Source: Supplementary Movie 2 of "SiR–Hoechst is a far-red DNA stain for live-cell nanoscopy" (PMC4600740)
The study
The authors join the DNA-binding core of Hoechst to the far-red fluorophore silicon–rhodamine and test the product as a DNA stain in living cells and tissue, looking at staining and toxicity.

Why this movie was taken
It is the test in tissue rather than cultured cells. The notum epithelium was dissected from Drosophila pupae 16 h after puparium formation (w1118; UAS>mRFP-Pon; Neur>Gal4 Jupiter-GFP/TM6B), incubated for 30 min in 1.6 µM SiR–Hoechst, embedded in a fibrinogen clot to reduce movement, and imaged with the dye still in the medium. Single panel: Jupiter-GFP, a microtubule marker, appears green; SiR–Hoechst appears red (colours inferred from the channels; mRFP is not listed as imaged). Spinning disk confocal; each frame is a maximum projection of 133 planes 0.5 µm apart (66.5 µm). The printed clock runs from 0 to 1859 s over 144 frames, about 13 s apart. Scale bar 10 µm.

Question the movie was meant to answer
How does the dye label cells in living tissue over time, and do the cells show any sign of harm during imaging?

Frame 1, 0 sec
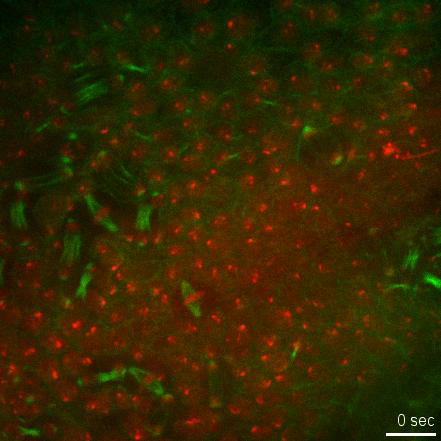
The pupal notum is a single-layered epithelium that will form the back of the fly's thorax. At about 16 h after puparium formation, its cells are known to be dividing, and sensory organ precursors are about to begin their asymmetric divisions. Jupiter-GFP binds microtubules, so it is weak over interphase arrays and strong where a spindle bundles them. SiR–Hoechst should bind AT-rich DNA in the minor groove and become brighter there. A bound dye could hinder chromosome condensation or separation, or damage DNA under illumination, so mitosis is a demanding test of harm.

The dye has already reached nuclei across the tissue. Most cells are in interphase, with one or a few bright foci inside a dimmer nucleus. These foci are probably clustered pericentromeric heterochromatin, whose satellite repeats are rich in AT. About fifteen cells are dividing, most of them toward one side of the tissue. Three, including the central one, hold their chromosomes as a compact plate across a bipolar spindle, as in metaphase. About a dozen others have Jupiter-GFP bundles between separated DNA masses, or well-separated poles, suggesting anaphase to cytokinesis. In the dividing cluster, two Jupiter-GFP foci about 5 µm apart flank one nucleus, possibly centrosomes in prophase.

Stained cells have therefore built spindles and aligned chromosomes, though most probably entered mitosis before the movie and some perhaps before the dye arrived. Whether they separate their chromosomes, and whether new cells enter division, will be more telling.

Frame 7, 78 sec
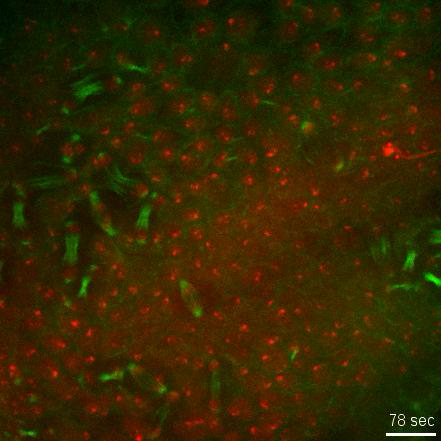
Stained cells are now separating their chromosomes. In the central metaphase cell the plate starts to loosen by about 26 s and splits after 39 s. By 78 s the spindle's middle is nearly clear, with DNA shifted toward both poles, where Jupiter-GFP has become concentrated. That fits anaphase: the checkpoint is satisfied, separase cuts cohesin, and shortening kinetochore fibres draw the sister chromatids apart. The two other metaphase cells, both toward the dividing side of the tissue, follow the same course within half a minute of it. SiR–Hoechst in the minor groove has therefore not blocked anaphase onset, although a thin lagging strand could be missed at this contrast.

Cells further along are in cytokinesis. Several interzonal microtubule bundles narrow at the waist, probably squeezed by an actomyosin ring, and another bundle strengthens between two separated DNA masses as its central spindle assembles. Interphase nuclei keep their bright foci. No new mitotic entry is clear yet.

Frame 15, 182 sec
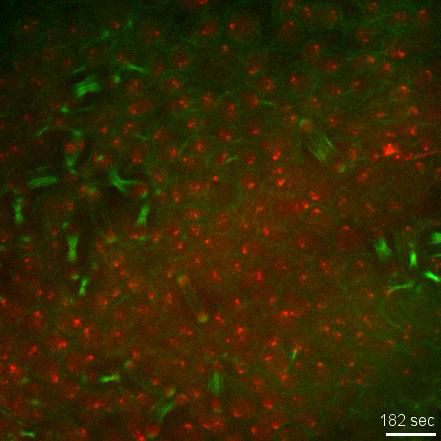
The dividing cells are moving from chromosome separation to rebuilding microtubules between the daughters. The central cell lengthens its spindle from about 6.5 to 9 µm, with DNA now at both ends. This is anaphase B, probably driven by sliding of antiparallel microtubules. Its Jupiter-GFP fades at the poles and along the spindle, as expected when kinetochore fibres depolymerise.

A cell toward the quieter side of the tissue shows the next step: parallel microtubule bundles appear between its well-separated poles from about 117–130 s, forming a central spindle. In older divisions these arrays become denser and several narrow at the waist, consistent with furrow ingression.

One cell in the dividing cluster now enters mitosis. Two Jupiter-GFP foci, already flanking its DNA at 0 s, move from about 5 to 6 µm apart, its DNA gathers into bright clumps, and from about 156 s microtubules reach from the foci across them. This fits prophase passing into prometaphase, although envelope breakdown is not marked. SiR–Hoechst has not visibly stalled late mitosis, and a stained cell can at least start a spindle.

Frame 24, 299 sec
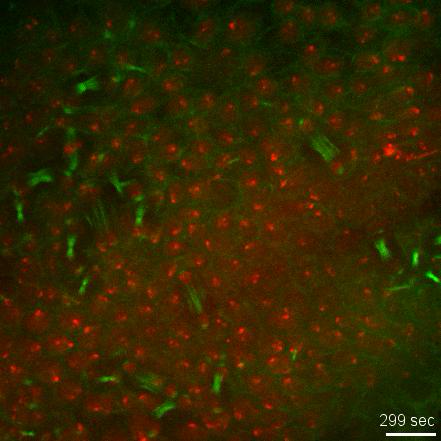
The central cell has gone from pulling its chromosomes apart to building the machinery that will divide it. Its poles move on from about 9 to 12 µm apart, nearly all before 286 s, so anaphase B runs until then and ends. Faint fibres between the DNA masses gather into distinct bundles by about 234–260 s and are dense by 299 s, as polar Jupiter-GFP fades and the daughter DNA forms compact masses. Falling Cdk1 activity probably lets Feo (the fly PRC1) and centralspindlin crosslink antiparallel microtubules here. Two other cells build similar arrays, so the sequence is repeated.

A neighbour below is further along: its broad bundle narrows from roughly 2.2 to 1.5 µm after 208 s, as expected if a contractile ring is squeezing it.

The newly mitotic cluster cell completes a bipolar spindle. Its poles reach about 7 µm apart by 260 s with Jupiter-GFP running between them, and its clumped DNA is gathered near the middle and tightens toward a band by 299 s. This is prometaphase congression with stain present, so the dye has not prevented spindle assembly or chromosome capture here.

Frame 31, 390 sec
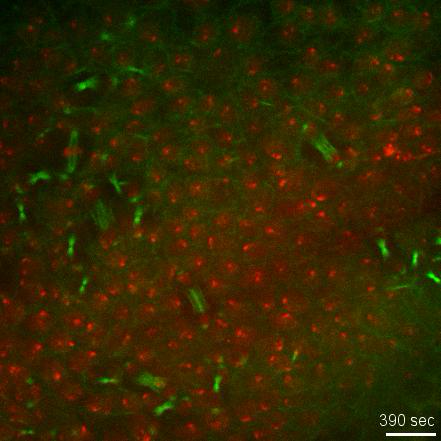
The central cell is consolidating its central spindle: its loose fibres become a few thick, parallel bundles by about 364 s, probably as Feo and kinesins crosslink and compact their overlaps. It shows no clear waist yet. The cell on the quieter side of the tissue, which built this array earlier, is starting to narrow it near the middle, and a fan-shaped array in the upper dividing group is further narrowed. This fits a ring, probably assembled through Pebble (the fly Ect2) and Rho1, pressing the microtubules together. A younger cell in the cluster fills in its sparse fibres, repeating the sequence, while the thinnest, oldest bundles hardly change, as stable midbody-stage remnants would.

The cluster cell that entered mitosis during imaging reaches metaphase. From about 338 s its SiR–Hoechst-labelled DNA forms a band across a slender spindle whose poles stay about 7 µm apart. Chromosomes carrying the dye have therefore congressed in about three minutes from the first spindle fibres. Interphase nuclei keep their foci, with no visible fragmentation or condensation suggesting death.

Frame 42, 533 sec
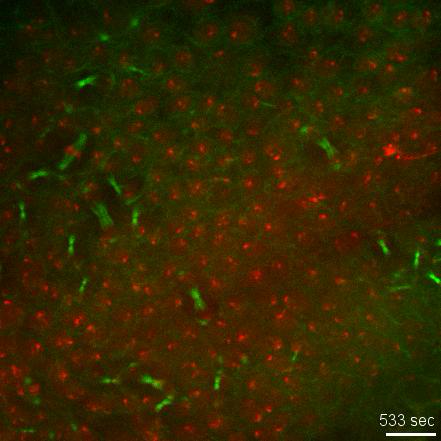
The central cell is now constricting. Its thick, parallel bundles keep roughly their length but narrow at mid-length from about 1.9 to 1.4 µm, mostly after 468 s, leaving flared ends. The furrow is probably squeezing the central spindle, starting some seven minutes after anaphase began. The quieter-side cell and the fan-shaped array, both ahead of it, become hourglasses, and the younger cluster cell thickens its fibres.

The cluster cell that congressed its chromosomes during imaging holds them as a tight plate while its spindle turns by about 30°, slowly at first and steadily after about 416 s. Dynein pulling on astral microtubules at the cortex probably drives this. In another fly epithelium, the wing disc, metaphase spindles are also still mobile (PMC4958339), so turning alone is not a sign of harm.

In the tissue's lower corner, two Jupiter-GFP foci about 5 µm apart, present since 0 s, flank DNA that has gathered into bright clumps, probably a cell in late prophase.

Interphase nuclei keep their foci. A large bright DNA clump near the tissue edge, with a thread leading from it, has stayed in place since 0 s; it could be a dead cell or a haemocyte, with no clear link to the dye.

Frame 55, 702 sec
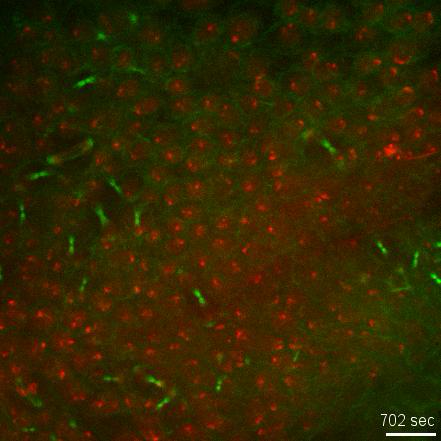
The cluster cell that aligned its chromosomes during imaging now enters anaphase. Its plate holds to about 598 s, is drawn out along the spindle by 637 s, and has shifted largely toward both poles by 702 s, so the dye has not held this cell at the checkpoint. Faint DNA between the poles could be trailing chromosome arms or a bridge; its fate will test segregation more strictly. The spindle turns a further 30° or so, nearly all before 624 s, then holds its new axis, suggesting that cortical pulling sets the division axis before separation. Its poles stay about 6.5 µm apart until 637 s and reach about 8.6 µm by 702 s, so anaphase B is already adding to chromosome-to-pole movement.

A second stained cell, in the tissue's lower corner, builds a spindle during imaging. Microtubules join its two Jupiter-GFP foci from about 611 s, and bright DNA clumps lie between them as the array lengthens, consistent with prometaphase.

In the central cell, the hourglass compacts into a narrow, two-lobed bundle, mostly by 624–650 s, consistent with ingression nearing completion and a midbody forming. The quieter-side cell does likewise, and the younger cluster cell narrows its broad fibres into an hourglass. Interphase nuclei keep their foci.

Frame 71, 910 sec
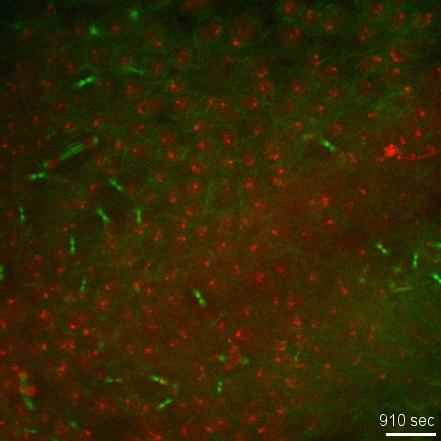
The cluster cell that aligned its chromosomes during imaging has now completed bulk segregation and is building its central spindle. Its mid-spindle DNA clears by about 715 s, roughly 100 s after the plate opened, so the material seen between the poles was probably trailing arms rather than a lasting bridge. Its poles reach about 11.5 µm apart by 832 s. Its interzone holds only sparse fibres until about 806 s, then fills with parallel Jupiter-GFP bundles that are dense by 910 s, while polar signal fades and the DNA forms compact masses about 9 µm apart.

The corner cell settles its chromosomes between the poles of its roughly 8 µm array and carries them more squarely across the middle by 910 s, approaching or reaching metaphase. Its spindle turns by nearly 40°, probably through cortical dynein.

A third cell, near the lower edge, is probably in prophase: its two Jupiter-GFP foci, about 5 µm apart on either side of DNA, brighten by about 819–845 s, as maturing centrosomes would, and the DNA becomes clumped. Together these strengthen the case for mitotic entry with stain present.

The younger cluster cell narrows its hourglass further. The central cell keeps its short, two-lobed bundle, consistent with a stable midbody. Interphase nuclei keep their foci, without widespread fragmentation.

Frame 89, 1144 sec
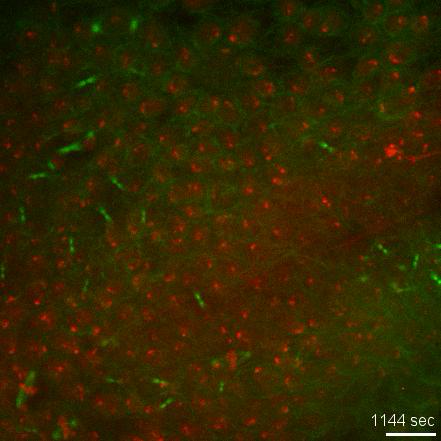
A stained cell near the lower edge has now moved from probable prophase to an aligned plate during imaging, the third cell seen to build its spindle and gather its chromosomes with the dye present. Its two Jupiter-GFP foci move from about 5 to 6–7 µm apart, mostly by 1066 s, while its scattered SiR–Hoechst clumps gather between them and form a transverse band from about 1027 s. Kinetochore capture and chromosome-arm pushing probably drive this congression, although envelope breakdown is not directly marked.

The corner cell keeps its DNA as a plate at mid-spindle while the spindle gradually turns about 40°, again probably through cortical dynein. Beside it, a second Jupiter-GFP focus appears across a DNA cluster, so another cell may be building a spindle.

The cluster cell that divided most recently squeezes its broad central spindle into a dense, tapered bundle, mainly after 1027 s, consistent with furrowing. Older midbody-stage bundles persist but dim, and interphase nuclei keep their foci.

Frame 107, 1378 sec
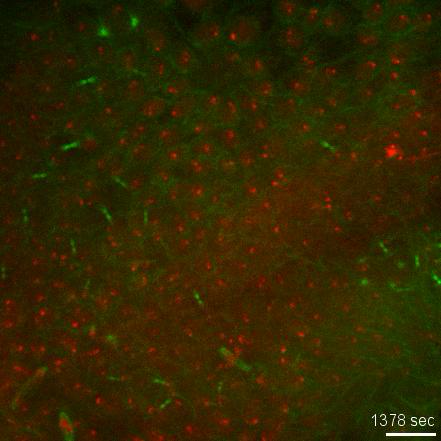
The corner cell that built its spindle during imaging has now passed the checkpoint and segregated most of its DNA, a second case of stained chromosomes going from spindle assembly to separation. Its plate opens from about 1209 s and most DNA has moved to the two ends by about 1290 s, as the poles move from about 6 to 9–10 µm apart. A faint DNA strand still joins the two masses after 1350 s, longer than in the central cell, so it could be a lagging arm or a thin bridge. Jupiter-GFP fades along the array, consistent with kinetochore fibres depolymerising in anaphase; no dense central spindle has formed yet.

Its neighbour, earlier only two foci flanking DNA, assembles a compact bipolar spindle around that DNA by about 1300 s, supporting prometaphase, though no transverse plate is clear.

The newly aligned cell near the lower edge thickens its spindle fibres and keeps its plate, while the spindle swings roughly 50°, mostly after 1300 s. It is probably still in metaphase, with cortical dynein reorienting its poles.

The cluster cell compacts its tapered bundle into a short, two-lobed midbody-like remnant, so cytokinesis nears completion. Interphase nuclei keep their foci.

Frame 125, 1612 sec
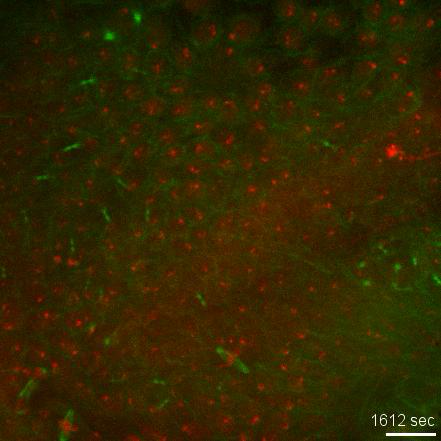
The corner cell that segregated its DNA is now building its central spindle. Its faded interzone gathers into parallel Jupiter-GFP bundles by about 1495 s, which become a dense array about 5 µm long. This is the same switch seen in earlier divisions, probably through microtubule crosslinking as Cdk1 activity falls, and no clear waist has formed yet.

Its neighbour advances from prometaphase toward metaphase: its spindle turns roughly 30°, mostly after 1520 s, and its DNA, previously stretched along the axis, now lies more across the middle.

The aligned cell near the lower edge has not entered anaphase. Its spindle swings steeper until about 1495 s, then returns near its earlier axis, so the poles are probably being pulled by competing cortical forces. Its DNA has stayed at mid-spindle for nearly ten minutes. In fly wing discs, spindle formation to anaphase averages about 11–12 min (PMC4958339), so this alone does not show a delay.

On the far side of the tissue, two pairs of Jupiter-GFP foci, each about 4 µm apart, flank nuclei, probably cells nearing mitosis.

Midbody-like remnants persist, some fainter. Beside one, DNA masses start to brighten and compact from about 1520 s, without flanking foci or a spindle. Elsewhere interphase nuclei remain intact.

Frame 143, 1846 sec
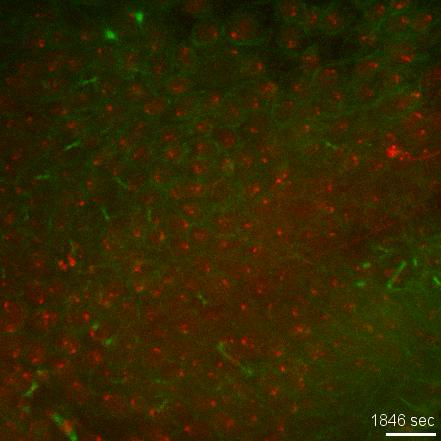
The lower-edge cell has now passed the checkpoint, but its chromosomes do not separate cleanly. Its SiR–Hoechst-labelled plate opens from about 1716 s and is drawn out along the spindle by 1768 s, yet at 1846 s a continuous strand still lies between the poles, with no compact DNA mass at either one. Earlier cells cleared this zone in roughly a minute, or under two at most. Its poles part by only about 0.6 µm/min, against about 1.6 µm/min in the central cell, as kinetochore-fibre Jupiter-GFP fades. The DNA may be bridging. Light-excited SiR–Hoechst causes such bridges and slow spindle elongation in human cells (PMC10509460), but one cell without a control cannot show that cause here.

The corner cell narrows its dense central spindle into an hourglass, consistent with furrowing. Its neighbour still holds DNA at mid-spindle, but its poles swing roughly 50°, mostly after 1690 s, probably through dynein-driven cortical pulling.

On the far side of the tissue, one pair of Jupiter-GFP foci becomes a spindle: fibres join them from about 1690 s and form a bar about 5 µm long by 1768 s, with clumped DNA alongside, so another stained cell has probably entered prometaphase.

Beside an old midbody-like remnant, DNA masses become two bright, compact lumps. Without flanking foci, death is likelier than prophase; elsewhere, interphase nuclei show no widespread damage.

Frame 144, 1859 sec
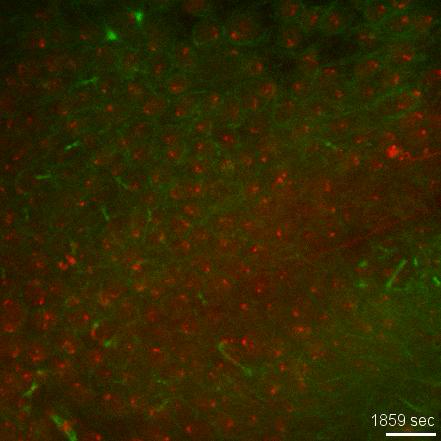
The tissue does not visibly advance in these last 13 s, which is short compared with the minutes each mitotic step has taken here. The lower-edge cell still has SiR–Hoechst-labelled DNA strung between its poles, so the movie stops before showing whether its chromosomes separate. The corner cell keeps its pinched central spindle, and its neighbour still holds DNA between its poles, so that cell's anaphase onset falls outside the movie. The paired bright DNA masses beside the old midbody-like remnant stay compact and lack a spindle, favouring death over prophase without proving it. Elsewhere DNA lies close to pairs of Jupiter-GFP foci with no spindle between them, probably cells still in prophase.

Interphase nuclei keep their heterochromatin-like foci to the end. Over 31 min, several stained cells built spindles, aligned chromosomes and passed the checkpoint, and most then separated their DNA and built and narrowed central spindles, so the bound dye does not generally prevent these steps. The last anaphase, still unresolved, is a possible sign of harm. The movie cannot exclude reduced entry, DNA damage or later arrest; those would need unstained controls, damage markers and longer follow-up.

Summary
The pupal notum is a proliferating epithelium. Its cells condense DNA, align it on a Jupiter-GFP-labelled spindle, separate it, and then bundle the interzonal microtubules that a contractile ring probably squeezes into a midbody. At 0 s SiR–Hoechst already marks nuclei, with bright foci that are probably AT-rich heterochromatin.

The central cell leaves metaphase from about 26 s, builds a central spindle by 299 s, narrows it from about 468 s and holds a midbody-like bundle by 702 s. A cluster cell starts a spindle at about 156 s, has a plate by 338 s, enters anaphase at about 611 s and compacts its own bundle by 1378 s. A corner cell builds a spindle from about 611 s, enters anaphase at about 1209 s and is furrowing at 1846 s. A lower-edge cell has a plate from about 1027 s and opens it at about 1716 s, but its DNA still spans the spindle at 1859 s. Before anaphase several spindles swing by 30–90°, probably through cortical dynein. Interphase nuclei mostly keep their foci, while older midbody-like bundles fade.

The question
Partly. The labelling answer is clear: nuclei are marked from 0 to 1859 s, and the dye follows DNA through alignment and separation. Uptake itself preceded the movie. On harm, about five stained cells assemble spindles during imaging (from about 156, 611, 1027, 1300 and 1690 s), and three of these pass the checkpoint. Two of them separate their DNA (611–715 and 1209–1378 s), but the third shows possible bridging (1716–1859 s). Metaphase of about 11 min is not clearly long: wing-disc cells average about 11–12 min from spindle to anaphase (PMC4958339). Widespread nuclear fragmentation is absent, though one pair of DNA lumps may be a dying cell. There is no unstained control, and in human cells the dye lowers mitotic entry without lengthening mitosis (PMC5962532), so apparently normal mitosis does not show that it is harmless. DNA damage and later arrest remain untested.

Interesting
1. Chromosome separation may worsen with time. Mid-spindle DNA clears in about a minute in the three cells dividing at 0 s and about 100 s in the cluster cell, leaves a faint strand in the corner cell, and does not clear within 140 s in the lower-edge cell, whose poles part at less than half the central cell's speed. In human cells light on SiR–Hoechst causes anaphase bridges (PMC10509460). The measurements are fairly certain; the cause is not, from so few cells. Compare anaphases with dye, light, both and neither, using a histone marker.

2. Dividing figures fall from about fifteen at 0 s to four at 1859 s, plus about three probable prophase pairs. A division wave may be ending, or dye and light may be reducing entry. The fall is fairly certain; the cause is unknown. Count entries with and without dye, at several light doses.

3. Two star-shaped Jupiter-GFP foci near the upper edge brighten about fourfold from 0 s, part from about 5 to 8 µm, then sit about 6.5 µm apart without forming a spindle. They may be centrosomes of a cell in late G2 or prophase, perhaps a sensory organ precursor, which divide at about 16.5 h (PMC8933001). Confidence is moderate for one cell, low for its identity. Image a centrosome marker, a nuclear envelope marker and mRFP-Pon together.

